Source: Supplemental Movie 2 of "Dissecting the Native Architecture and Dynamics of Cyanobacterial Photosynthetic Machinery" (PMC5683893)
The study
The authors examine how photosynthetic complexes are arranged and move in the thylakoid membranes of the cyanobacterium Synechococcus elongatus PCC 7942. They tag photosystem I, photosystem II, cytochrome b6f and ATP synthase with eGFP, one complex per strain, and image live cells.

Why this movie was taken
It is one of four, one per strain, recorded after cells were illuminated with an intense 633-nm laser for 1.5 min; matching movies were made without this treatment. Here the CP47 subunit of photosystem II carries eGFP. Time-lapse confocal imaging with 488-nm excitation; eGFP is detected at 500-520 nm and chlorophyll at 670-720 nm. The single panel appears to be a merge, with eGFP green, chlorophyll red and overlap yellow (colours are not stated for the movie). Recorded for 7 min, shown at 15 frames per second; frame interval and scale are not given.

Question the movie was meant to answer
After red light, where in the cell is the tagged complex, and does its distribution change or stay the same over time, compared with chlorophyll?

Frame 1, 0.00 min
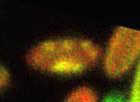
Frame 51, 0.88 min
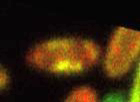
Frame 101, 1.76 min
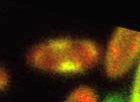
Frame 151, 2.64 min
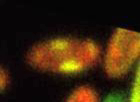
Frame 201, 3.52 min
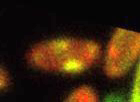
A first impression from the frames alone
The straight cut across the adjacent rod creeps along it, suggesting the movie was drift-corrected. Frames: the upper end of this rod is a sharp, slanted straight line, unlike every other cell edge. It advances steadily down the rod by roughly a twentieth of the central cell's length (estimated by eye), while the rod's lower tip and the central cell stay still. Inference: the line is probably the border of the original image, moving because frames were registered to the cells. The notes used stationary neighbours to argue against field drift; if frames were registered, stationary neighbours say nothing about drift in the original recording. Lateral drift does not prove focal drift, but makes it more plausible, so the cause of the pool shift and polar chlorophyll rise becomes less certain. The rod's steady eGFP rim and tip remain evidence against a large focus change.

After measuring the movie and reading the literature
The cut cell end is a moving image border
The flat end of one neighbouring cell is the edge of the original picture, which slides slowly because the frames were apparently shifted to hold the cells still; this hides a small sideways drift but does not by itself explain the movement of photosystem II inside the central cell.

First, what could not be tested: there are no raw files, processing records or z positions. Registration is inferred, and stable focus is not proven.

The rod beside the central cell has a flat, slanted upper end. It is not a cell feature. The line is straight to within 0.3 px, is 2-3 px sharp where real cell edges spread over 8-14 px, and creeps 3.5 px at right angles to itself, 5% of the central cell's length. It runs on through empty background as a small step in black level at nearly the same slope. Meanwhile most cell edges move 1.3 px or less; the largest exceptions are 1.7 px, each in one colour only. The border of the recorded field against black fill, moving because frames were shifted to follow the cells, explains this best.

A moving border is seen in two of the six movies examined. In the PSI movie a black wedge enters near frame 541, travels about 29 px at right angles to itself, and clips a cell from about frame 691, while five edges of four cells change by at most 0.3 px. Two other movies are usable negatives, one is weak, and one is blind because its background is already at the padding level. A border outside the crop would never be seen. Two movies were not opened.

For the biology, stationary neighbours no longer show that the raw field was stable. But a common shift cannot move a PSII pool within its own cell. In the one cell measured, the pool's centroid moves 8 px, its left edge 11.5 px and its right edge 3.6 px. No common loss of sharpness is seen, and the time courses differ from the border's. Against this, chlorophyll rises by 7-31% in neighbours too, a green object dims by 31%, central sharpness falls 3.6%, and the central cell's right tip retreats about 1 px. A small focus change is therefore not excluded, and bleaching or a light response could give the same signs.

The confocal Methods do not mention registration. Figure 8C shows the cut without comment, and the text reports PSII spots moving and merging. Figure 8A's '12 min' panel shows a cell end that the movie has clipped by then. Supplemental Figures 8 and 9 could not be displayed. Padding or cropping after alignment is routine. The first reader was right about the line; it is an ordinary processing artefact with limited effect on the biology.

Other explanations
1. Real flat or shrinking cell end (<1%): line continues outside the cell and is 2-3 px sharp. 2. Physical edge in sample or optics (about 1%): would be blurred like cells. 3. Fixed mask or compression artefact (about 1%): would not creep smoothly at 15 degrees; repeats at a different angle in mmc2. 4. Cells drifting in an unregistered movie (<1%): border would stay fixed. 5. Registration pulled along by changing brightness, with no true drift (about 2%): neighbours would then move with the border; most of their edges do not. 6. Manual cell-following crop: not separable from registration. 7. Focus drift as main cause of the pool shift and polar chlorophyll rise (about 12%). Against: no common loss of sharpness; pool shift and central polar rise 63% and 68% complete when the line is at 44%; detrended r 0.11 and -0.01; rod-tip rise starts later. For: chlorophyll also rises in neighbours (rod +15%, rod tip +31%, bottom cell +7%, central +7%), the green object dims 31%, central sharpness falls 3.6%, and the central right tip retreats about 1 px. These could also be bleaching or a light response.

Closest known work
PMC11355451 (passages opened) is nearest: it says each frame must be padded or cropped when aligned. Same: alignment exposes frame borders. Differs: a general tool, other data. PMC10022679 (passages opened): corrected stacks were cropped to a common size before measurement; here the border stays in view. PMC5683893 (source, opened): Figure 8C shows the cut, unexplained. PMC5943362 (not opened, search result only): focus control in time-lapse imaging. What is left as new is only the file-specific note about these two movies and one figure panel.

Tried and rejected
Raw agreement between line and pool or polar chlorophyll: all rise steadily, so uninformative; detrended correlations near zero. Focus proxy: a 1-px blur lowers sharpness 5.7-7.2%; observed changes central -3.6%, rod +0.8% (dipping to about -5% mid-movie), bottom cell -0.9%, so less than a 1-px blur is not excluded. Central-cell correlation shift (3.6 px in x) rejected as drift because the bright pool dominates it. Rotation from line slope rejected: cut 0.26 to 0.275, background step 0.258 to 0.253. Black-level detector: positive on both visible cases, blind in mmc7. PSI left-column top edge moves about 2 px, mostly before the wedge appears, so residual motion exists there too.

